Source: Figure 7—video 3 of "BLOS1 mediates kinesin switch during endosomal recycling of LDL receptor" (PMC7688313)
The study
The authors ask how the LDL receptor is returned to the cell surface in liver cells, and what the protein BLOS1 and the kinesin motors KIF13A (kinesin-3) and KIF3 (kinesin-2) do in moving recycling endosomes along microtubules.

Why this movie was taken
To watch recycling endosomes on their microtubule tracks in a live cell, particularly where microtubules cross. The cells are human liver-derived Hep G2 according to the methods; the caption does not say whether this cell is a control or a knockdown. Green, RAB11A-GFP, marks recycling endosomes; red, Tubulin Tracker Deep Red, marks microtubules. There is a single panel. The opening frame shows both colours; the closing frame shows only the red channel with tracking marks. White arrows point to selected microtubule intersections; magenta circles mark followed endosomes. Zeiss LSM 880 Airyscan, 0.32 s between frames; the printed clock reads 00:00 in the first frame and 00:54 in the last (apparently min:s), and the sequence may be played more than once. Scale bar 5 µm.

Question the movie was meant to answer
How do recycling endosomes behave when they reach microtubule intersections?

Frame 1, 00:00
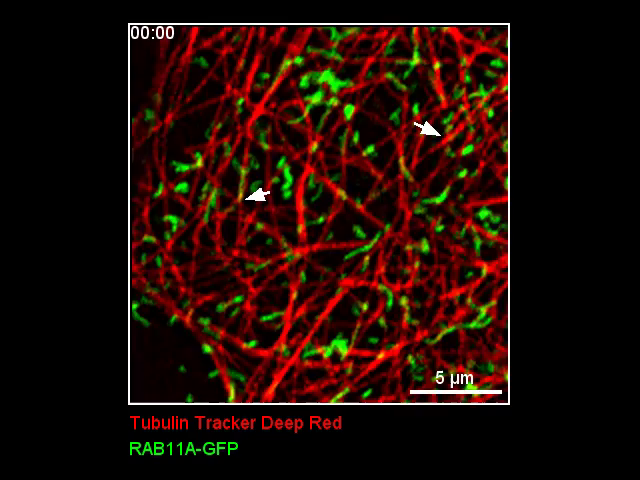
Recycling endosomes in this liver-derived cell are spread through a dense microtubule mesh, so cargo moving any distance will meet crossings every micrometre or two. RAB11A, the GTPase on their membranes, helps recruit the machinery that returns internalised receptors, here the LDL receptor, to the surface. Kinesins generally walk toward microtubule plus ends, often peripheral in such cells, while dynein pulls the other way. The study asks how KIF13A and KIF3, with BLOS1, share this work; neither the motors nor the receptor is labelled here.

At a crossing, motors on one endosome can engage both tracks, so it might pass, pause, switch or reverse. In other systems, the outcome depends on which motors are engaged and on the spacing between filaments.

At this moment RAB11A membranes are small puncta, tubules up to about 2 µm long, and a few larger clusters, probably several endosomes packed together. Many tubules lie along microtubules, including one leading to an arrowed intersection, consistent with attachment and perhaps stretching by motors. Others show no obvious track, although faint or out-of-plane microtubules could be missed. Single microtubules and thicker, probably bundled tracks run in many directions. One still image cannot tell moving endosomes from tethered ones, or reveal track polarity.

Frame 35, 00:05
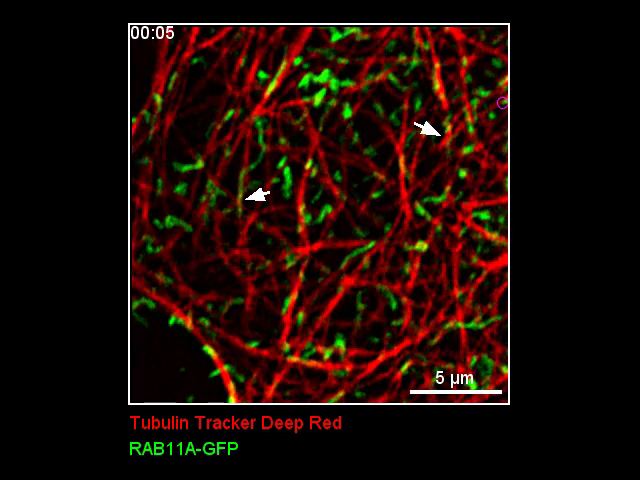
Some recycling endosomes are being drawn out along microtubules while others barely move, so RAB11A membranes differ in how strongly they are pulled or held. At the left arrowed intersection, the short tubule becomes part of a thin, winding RAB11A profile about 5 µm long, whose lower tip ends about 1 µm beyond the crossing. Motors at the tip probably carried it through while the rest trailed, although two tubules lined up end to end could look the same. Another long tubule near the lower right straightens and lengthens, consistent with tension from motors.

In contrast, the central tubule beside a track junction and much of the upper cluster stay nearly in place, as expected if they are tethered or pulled by opposing motors. Several microtubules also seem to bend or shift, but focus drifts slowly from about 00:04, so much of that apparent movement may be filaments entering and leaving the focal plane. The authors have just begun following an endosome at the right edge; its behaviour is not yet shown.

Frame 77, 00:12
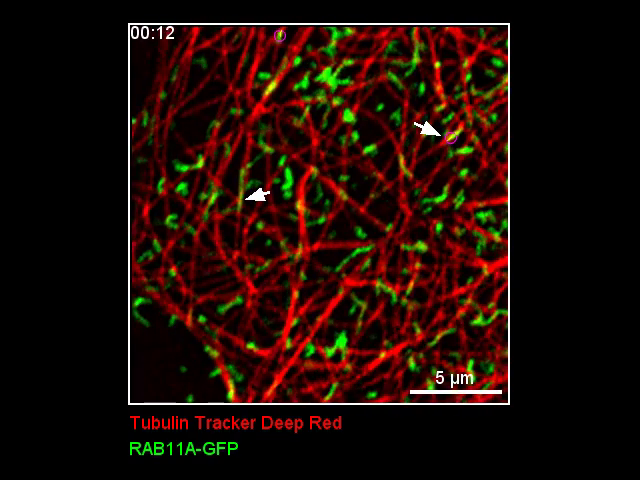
A recycling endosome makes a directed run along a microtubule and then stalls at the right arrowed intersection, the first followed approach to a crossing in this movie. It covers about 3.4 µm from the right edge, at about 0.8 µm/s at first, then slowing to about 0.6 µm/s over the last micrometre. By 00:12 it has stopped, after slipping back about 0.2 µm, and lies as a rod about 1 µm long on its track with its leading tip at the crossing. The fast, straight phase fits processive motor transport. The authors' labelled copy of this recording puts the cell periphery on the side the endosome is heading for, so a kinesin is the likelier motor if plus ends point outward here, as they often do; the motor itself is not labelled. The stall probably means that the crossing filament obstructs it or that motors engage both tracks and pull against each other.

At the left intersection, the RAB11A tubule remains aligned with its track but its tip has not advanced, so it too appears held there. Its winding upper part is now less continuous, through separation or a change of focus.

The upper cluster remains anchored while nearby microtubules seem to rearrange, partly through focus. A second endosome is now being followed at the upper edge, without yet reaching a marked crossing.

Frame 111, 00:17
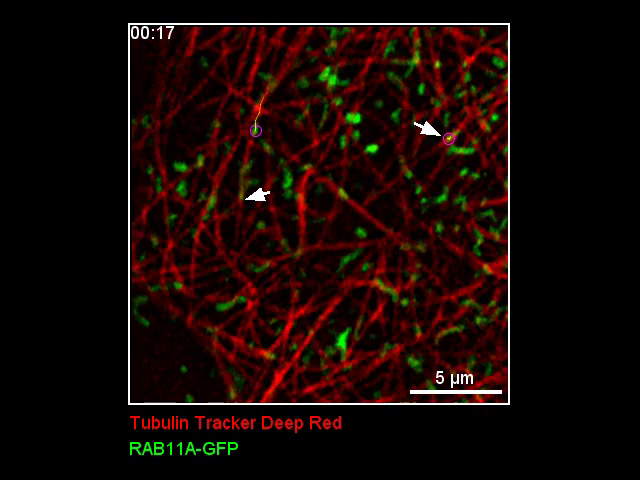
The second followed endosome shows that a crossing need not stop transport: it moves about 5 µm outward in 5 s along a microtubule bundle and passes the unmarked junction where several filaments meet. Its progress is stop-and-go. It nearly halts for about a second at 00:13, some 3 µm before the junction, then meets a bright RAB11A tubule parked on the bundle. A RAB11A profile is drawn out from there through the junction, and its tip separates as a punctum by 00:17, still nearly 4 µm from the left arrowed intersection. Motors probably carried the endosome past the parked membrane, though a tip pulled from that membrane would look the same.

In contrast, the first endosome stays at the right intersection, jittering by only a fraction of a micrometre. Motors probably pull against each other or a tether holds it, making its stall a sustained arrest.

The left RAB11A tubule, whose tip had reached about 0.8 µm beyond its crossing, withdraws to within about 0.2 µm of it between 00:13 and 00:15 as the tip loses contact with a neighbouring tubule. Opposing motors or elastic recoil could pull it back. Lower in the cell, a branched RAB11A tubule resolves into a straight, track-aligned tubule and separate puncta, suggesting fission, although touching endosomes moving apart would look alike. The final field-wide dimming affects both markers, so it does not indicate RAB11A loss.

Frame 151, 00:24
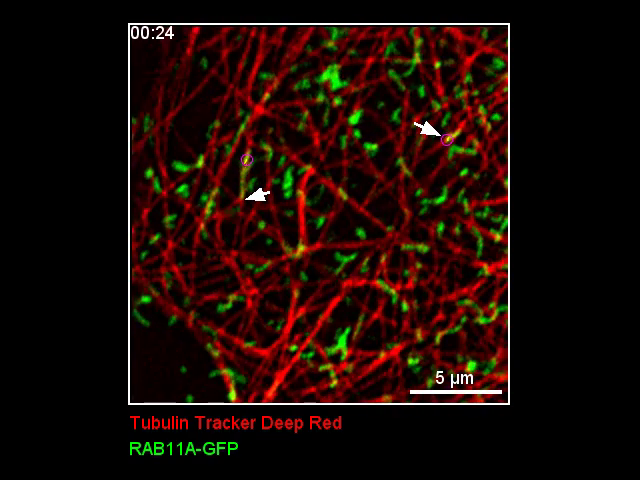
The second followed endosome stops short of the left arrowed intersection, so its transport is interrupted before it tests the crossing. It continues for about 2.2 µm in roughly 3 s, then halts at 00:20 about 1.5 µm from the crossing and backs up by about half a micrometre. It stops where the upper end of the stationary RAB11A tubule occupies the same path. The held tubule probably acts as a roadblock, so one cargo stalled at a crossing could queue those behind it. Tethering to the tubule, or opposing motors such as dynein gaining the upper hand, could also explain the stop and slight reversal.

The first endosome still only jitters at the right intersection, now more than 10 s after arriving, which supports a sustained arrest.

In the lower centre, a straight RAB11A tubule becomes Y-shaped, its arms spreading over several seconds. Motors on different tracks may be pulling out a branch, although a second tubule sliding alongside would look similar.

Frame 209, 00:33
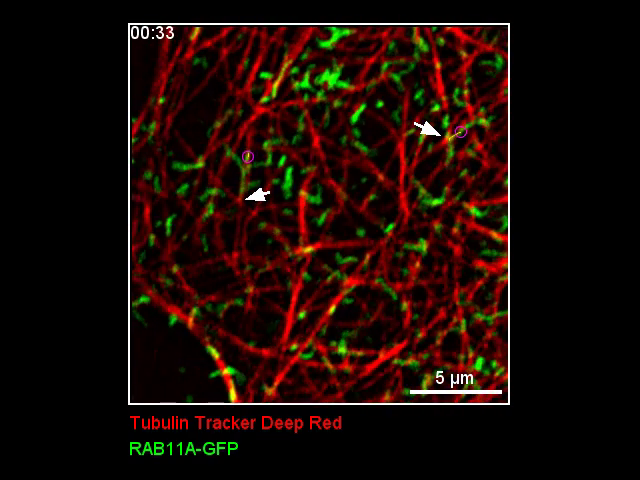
The first followed endosome finally leaves the right arrowed intersection, apparently by reversing rather than passing. After about 21 s of jitter there, it moves about 0.8 µm back toward the side it came from, inward in the cell, between 00:32 and 00:33. Opposing motors probably broke their stalemate when one team let go or gained force; other work links RAB11A both to KIF3B through Rip11 and to dynein through FIP3 (PMC9081326), so dynein is a plausible inward motor. A switch onto a nearby filament with a similar heading would look much the same. The inner end of the rod-shaped endosome now meets a RAB11A cluster, where it stops.

The second endosome remains held behind the RAB11A tubule at the left intersection, shifting by only a few tenths of a micrometre. With the tubule still in place, this continues to fit a roadblock, though a tether is not excluded.

The Y-shaped tubule loses its stem by about 00:25 while its two arms stay joined as one bent tubule, so it either divided or was two tubules that slid apart. Around 00:33, many microtubules and endosomes change together, probably partly through a focus shift, so the fading of the lower RAB11A cluster need not mean dispersal.

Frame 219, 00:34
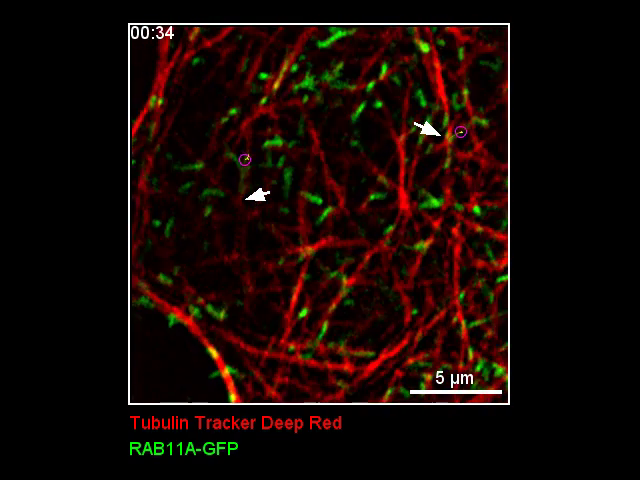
The first followed endosome does not turn its reversal into a run. Its followed tip stays about 1 µm back from the right arrowed intersection through this interval of about 1.5 s, while its inner end remains against the RAB11A cluster beside a steep microtubule. Its retreat so far is therefore a single short step followed by another pause, as expected if opposing motors only briefly lost their balance, or if the cluster or another filament caught the endosome. This weakens the idea of a clean switch onto a nearby track.

The second endosome shifts by only about 0.2 µm, no more than its earlier jitter, and remains short of the left intersection. The RAB11A tubule ahead of it grows fainter, but so do the surrounding microtubules, so this does not show that a roadblock has cleared.

The upper RAB11A cluster also thins as some tracks fade and others sharpen. That pattern fits a focus shift better than synchronised microtubule disassembly or endosome dispersal. Near the centre, a hooked RAB11A profile appears as a straighter rod, perhaps through motor tension or changed focus.

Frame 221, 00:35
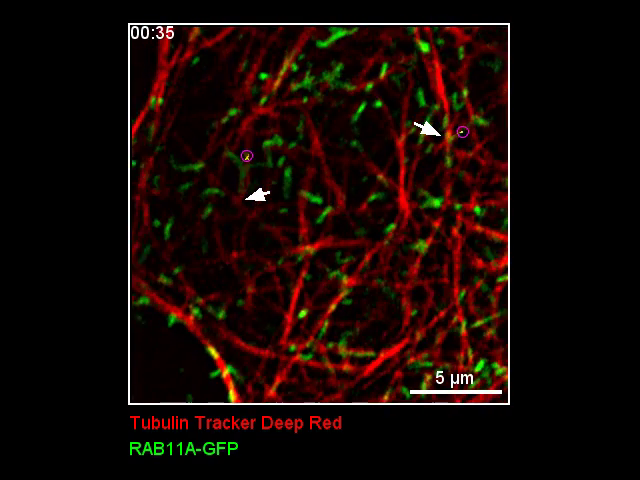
Both followed endosomes remain paused, so neither crossing is resolved in this third of a second. The first stays about 1 µm back from the right arrowed intersection, moving only about 0.1 µm, so its retreat still has not become a run. The second shifts about 0.2 µm away from the left intersection, within its earlier jitter. The RAB11A tubule ahead of it shows clearly again, with the two side arms at its upper end that were present before it faded, so the possible roadblock had not cleared. One arm reaches toward a neighbouring bent tubule, so the endosome waits beside a branched or touching set of RAB11A membranes.

In the lower cell, a microtubule now continues for about 3 µm beyond a crossing where little was visible before. Microtubules typically grow at only a fraction of a micrometre per second, so this filament probably swung or came into focus rather than polymerised. Beside it, RAB11A membrane also reappears above a horizontal tubule that has itself stayed put, supporting the view that the earlier fading was not dispersal. A track-aligned tubule nearby looks shorter and dimmer, through relaxation or tilting out of focus.

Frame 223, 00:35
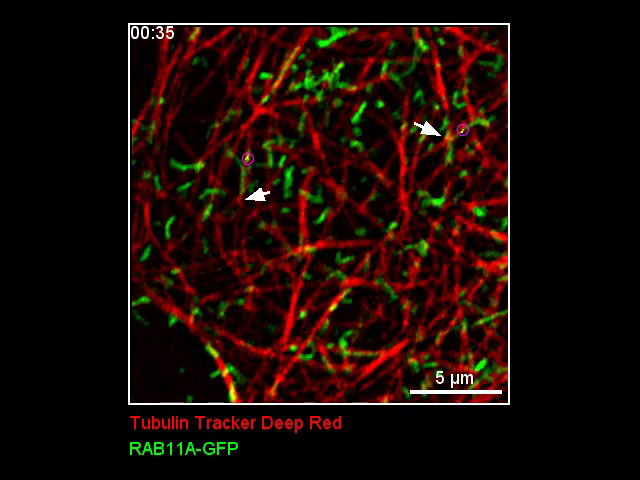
Neither followed endosome resumes transport in this fraction of a second. The first moves only about 0.1 µm and stays roughly 1 µm from the right arrowed intersection. The second shifts about 0.2 µm back toward the left one, undoing its last displacement, as expected for jitter on a tether or between opposing motors.

The RAB11A tubule ahead of the second endosome is still there with both side arms, one of them running to the neighbouring bent tubule. They were also there before the focus dip, so they are probably lasting branches or contacts that help anchor the tubule.

Many microtubules appear across the cell at once while thick bundles narrow, too fast and too widespread for polymerisation, so this again fits a focus shift. The sharper view shows a filament reaching the right crossing obliquely, and RAB11A membrane extending almost to the first endosome. More tracks could let motors pull in competing directions there, and a connected tubule could restrain the endosome, but neither is shown directly.

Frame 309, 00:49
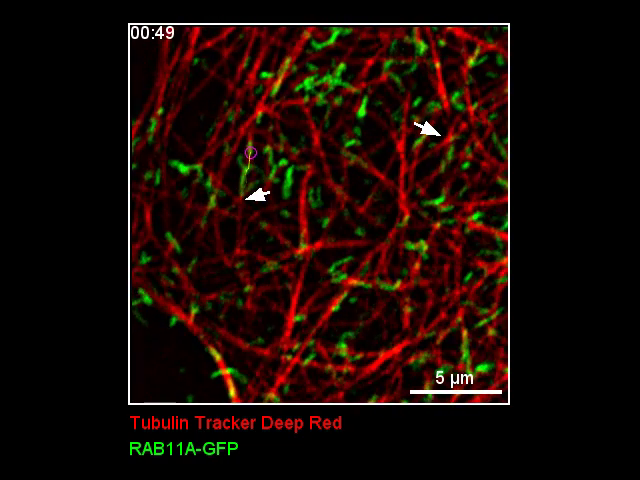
Both followed endosomes reach a crossing and go back, so in the two followed cases a marked crossing ends in reversal, not passage. The first endosome's retreat does become a run: its circle moves about 2.6 µm farther inward in roughly 5 s, through the RAB11A cluster beside the steep filament, and leaves the field just after 00:40. Because it overlaps that cluster, its identity on the far side is less certain.

The second endosome resumes after 00:37, reaches the left intersection at about 00:41, holds there for roughly 5 s, then from 00:46 backs up about 2.3 µm by 00:49. It advanced alongside the RAB11A tubule, which is still in place, so that tubule was not an absolute roadblock. Steady movement both ways suggests that opposing motors, perhaps a kinesin outward and dynein inward, took turns winning; a nearby antiparallel microtubule could do the same. In a reconstituted system, vesicles carrying dynein and kinesin-3 pause in a tug-of-war and can then reverse without further regulators (PMC10662051).

From 00:47 another RAB11A endosome leaves the thick bundle and comes outward through the unmarked junction, slowing only slightly. Lower right, an arched RAB11A tubule dims while a straight one on a steep microtubule brightens, probably mostly because focus drifts.

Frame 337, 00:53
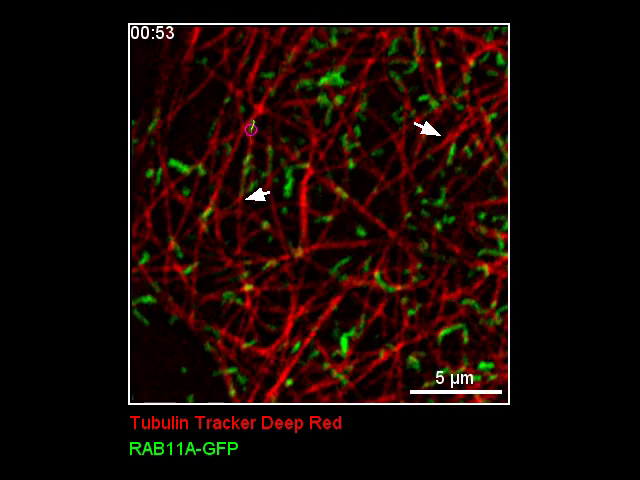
The second followed endosome meets oncoming traffic and carries its reversal further instead of trying the left intersection again. While it hesitates until about 00:50, the other RAB11A endosome comes outward along the same path at about 0.7 µm/s and meets it head-on. The followed signal then retreats about 1.6 µm in 2 s, stopping near 00:52 about 4.2 µm from the intersection and just short of the unmarked junction, while RAB11A membrane appears on its outward side and joins the top of the left tubule. The two probably pass each other, which would mean opposite travel along one track bundle within a second, though they merge in the image and could have exchanged places in the tracking. Retracing the path this fast fits processive motors, possibly dynein. By 00:53 it sits about 0.5 µm back toward the intersection, a return that starts before the focus shift.

RAB11A tubules also change along tracks. One near the lower centre curves up along a bent microtubule, and another appears longer beside a small cluster, through pulling at its tip or refocusing.

The arched tubule at lower right reappears, so its earlier dimming was probably a change of focus rather than fission. The simultaneous loss of thick bundles at 00:53 is probably also focus.

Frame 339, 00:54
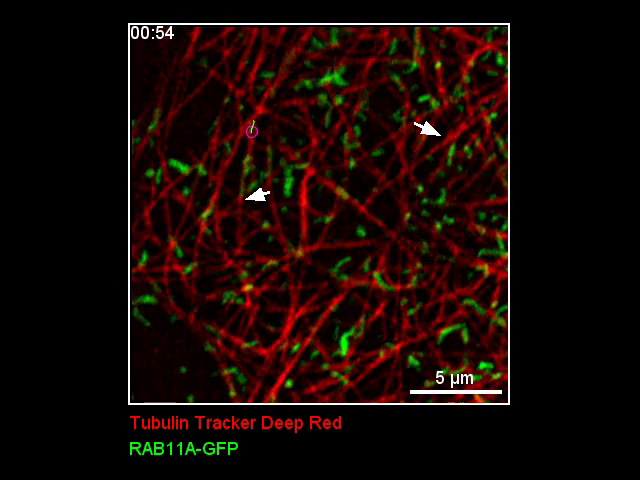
The second followed endosome creeps about 0.1 µm farther toward the left arrowed intersection, continuing the slow outward return it began after its retreat, so its reversal has not simply ended in a standstill. It remains about 3.6 µm away. Opposing motors may be re-engaging, although recoil on a tether near the unmarked junction would look the same. Its next direction remains open.

Elsewhere, RAB11A membranes keep their places in this third of a second. The bright lower cluster still sends its tubule up toward a nearby microtubule, and the arched tubule at lower right persists, which supports refocusing over fission. The main microtubule tracks barely shift, so the followed endosome's slow return has no obvious cause in track rearrangement.

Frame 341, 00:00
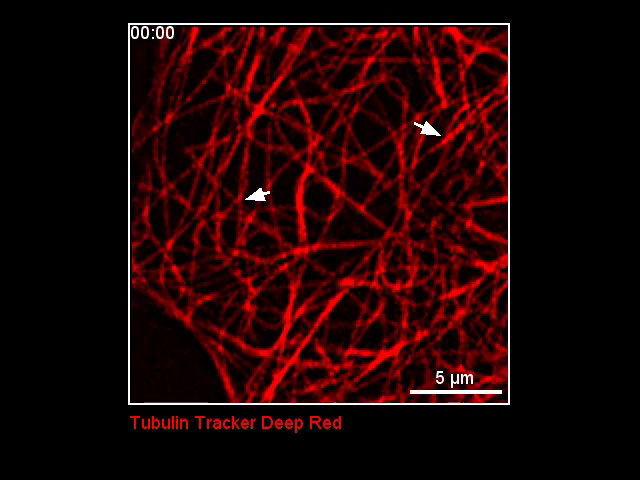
The movie has restarted at 00:00 with only the microtubule channel shown, so the absence of RAB11A is a display choice and not endosome loss. No cell time links this frame to the previous one.

Seen alone, the microtubules form tracks that largely outlast the recording: the thick bundles, the looped filaments at lower centre and the filaments at both arrowed intersections are recognisable at 00:00 and 00:54. Small differences in the shape of some bundles may reflect flexing or focus, but the network is not rebuilt. Wholesale track loss therefore cannot explain the two reversals, which supports changes in motor engagement, although local shifts remain possible. Fainter filaments at the end probably reflect bleaching or focus more than disassembly.

A curved bundle borders a nearly microtubule-free area at lower left, the side that the authors' labelled copy of this recording marks as peripheral. RAB11A membranes lay there at 00:54, so it is probably a microtubule-poor outer region of this cell or a neighbouring cell, not empty space. Both followed endosomes therefore approached their crossings outward and returned inward.

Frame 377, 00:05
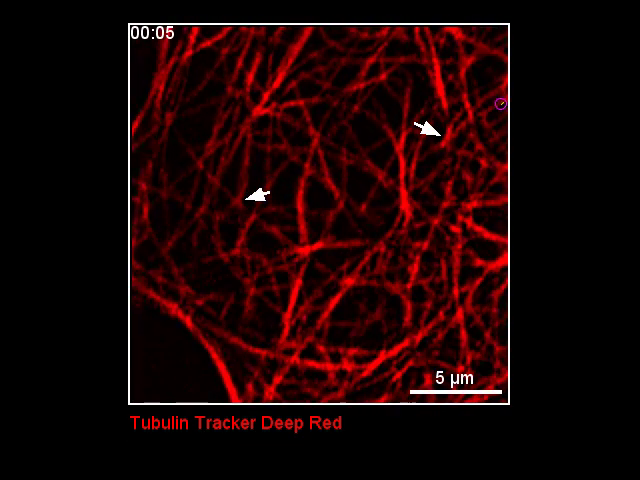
The microtubule tracks beneath the recycling endosomes hold their overall layout over these seconds, although different layers of the network come into view. In the lower right of the cell, fine filaments inside a looped set fade while a broad arc and a nearly straight filament several micrometres long sharpen beside it. The change is gradual and cell-wide, with fine filaments fading as thick bundles sharpen, so it fits slow focus drift through stacked microtubules better than bending, sliding or polymerisation. Small local movements could be hidden within it. For an endosome, such stacking matters: filaments that seem to cross in one image may lie at different heights.

Tracking of the first endosome begins at 00:05 at the right edge, beside fine filaments heading toward the right arrowed intersection. The thick oblique filaments at that crossing now look thinner, probably for the same reason, so this does not show that its choice of tracks has changed.

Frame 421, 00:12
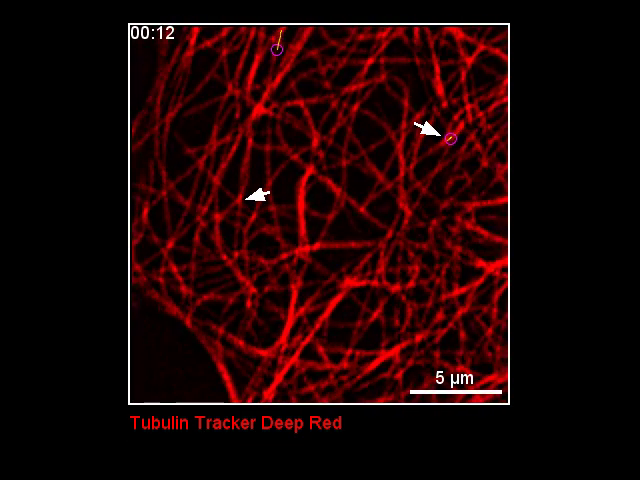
The first followed endosome stalls at the right arrowed intersection although its track does not appear to end there, which favours obstruction or competing motors over running out of track. Its tracked path follows a set of oblique, nearly parallel microtubules, at least one of which seems to continue past the crossing. The endosome slows from about 1 µm/s to roughly 0.6 µm/s over the last micrometre before halting around 00:11, perhaps as motors begin engaging other filaments.

Those oblique filaments reappear abruptly at 00:08, along with fine microtubules across the cell, so their earlier thinning was probably defocus rather than a change in available tracks. In the lower right, the broad arc flattens and its far limb fades, while a small U-shaped loop becomes clear above it. Some bending is possible, but refocusing contributes.

The second endosome appears near 00:11, barely moves for about a second, then sets off outward at about 1.2 µm/s between thick bundles converging on the unmarked junction. Its exact track is unclear, but several nearby filaments could offer it a bypass.

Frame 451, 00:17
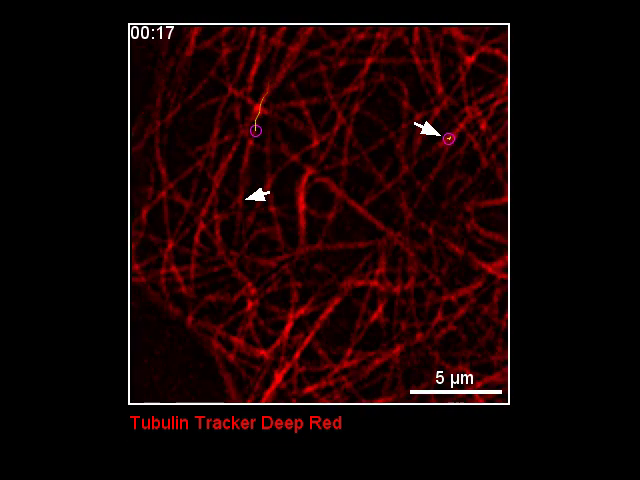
The second followed endosome passes the unmarked junction in a stop-and-go run, and its longest stop is not at the junction, so the crossing filaments are not clearly what slows it. Its track covers about 4.5 µm in 5 s. It nearly halts for about a second at 00:13, some 3 µm before the filaments meet, then moves at roughly 1.8 µm/s, slows to about 0.6 µm/s for half a second as it nears the junction, crosses at about 1.5 µm/s, and slows again beyond it. Brief loss of motor grip, obstacles on the bundle or other membranes could cause these halts; RAB11A is not displayed here. Below the junction the tracks diverge, and the endosome turns slightly onto the one leading to the left arrowed intersection rather than the thicker neighbouring one.

The first endosome shifts only about 0.1 µm while oblique filaments remain visible on both sides of the right crossing, so its arrest still does not look like loss of track.

A diagonal filament near the centre gradually becomes traceable beyond a crossing, perhaps by shifting, but the broad fading at 00:17 is probably defocus rather than disassembly.

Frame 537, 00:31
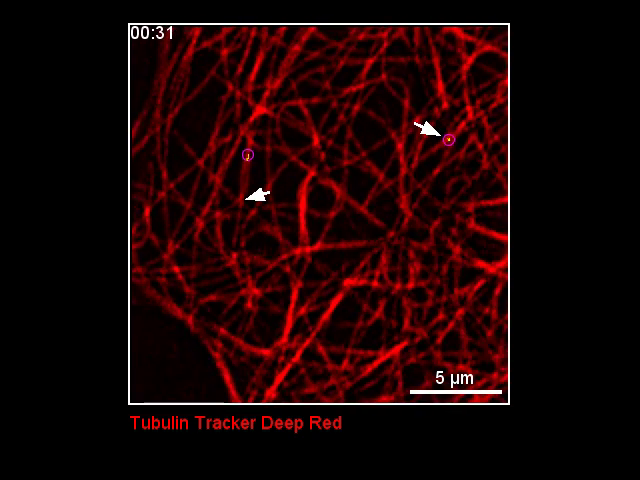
Both followed endosomes stay arrested while microtubules remain traceable on both sides of them, so neither seems to have run out of track. The second endosome stops about 2 µm short of the left arrowed intersection and holds from about 00:22 to 00:29, then creeps back roughly 0.3 µm by 00:31. Because its filament continues toward the crossing, a tether, competing motors or the RAB11A tubule seen there earlier is more likely to hold it. The first endosome shifts by less than 0.1 µm overall at the right intersection, where oblique filaments persist, as expected if motors are stalemated or it is tethered.

The network itself keeps flexing. At lower centre, a bundle that first leans and curves into a neighbouring arc becomes steeper and straighter over about 5 s, then keeps that shape. Bending or sliding under motor or actin forces probably contributes, with some refocusing. The fine filaments that faded at 00:17 return cell-wide, supporting defocus over disassembly.

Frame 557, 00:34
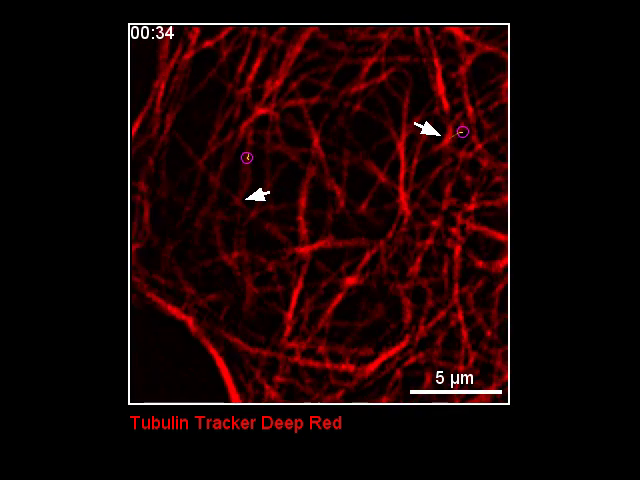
The first followed endosome leaves the right arrowed intersection in one quick burst, so its arrest ends as a sudden release rather than a gradual slide. It barely moves until 00:32, then covers more than half a micrometre in well under a second. It slows to a pause about 0.8 µm back by 00:34. Its path lies along the oblique microtubules by which it arrived, which fits reversal, probably because one motor team let go and dynein or another opposing motor took over. Neighbouring parallel filaments leave a track switch possible. It pauses close to another steep filament, perhaps a new obstacle.

The second endosome drifts only about 0.2 µm toward the left intersection, within its earlier jitter.

At 00:34 a thick diagonal bundle in the lower cell abruptly dims while the margin bundle strengthens and a nearly horizontal one sharpens. This is too sudden for assembly or disassembly, so the apparent track changes mostly reflect focus and do not explain the earlier release.

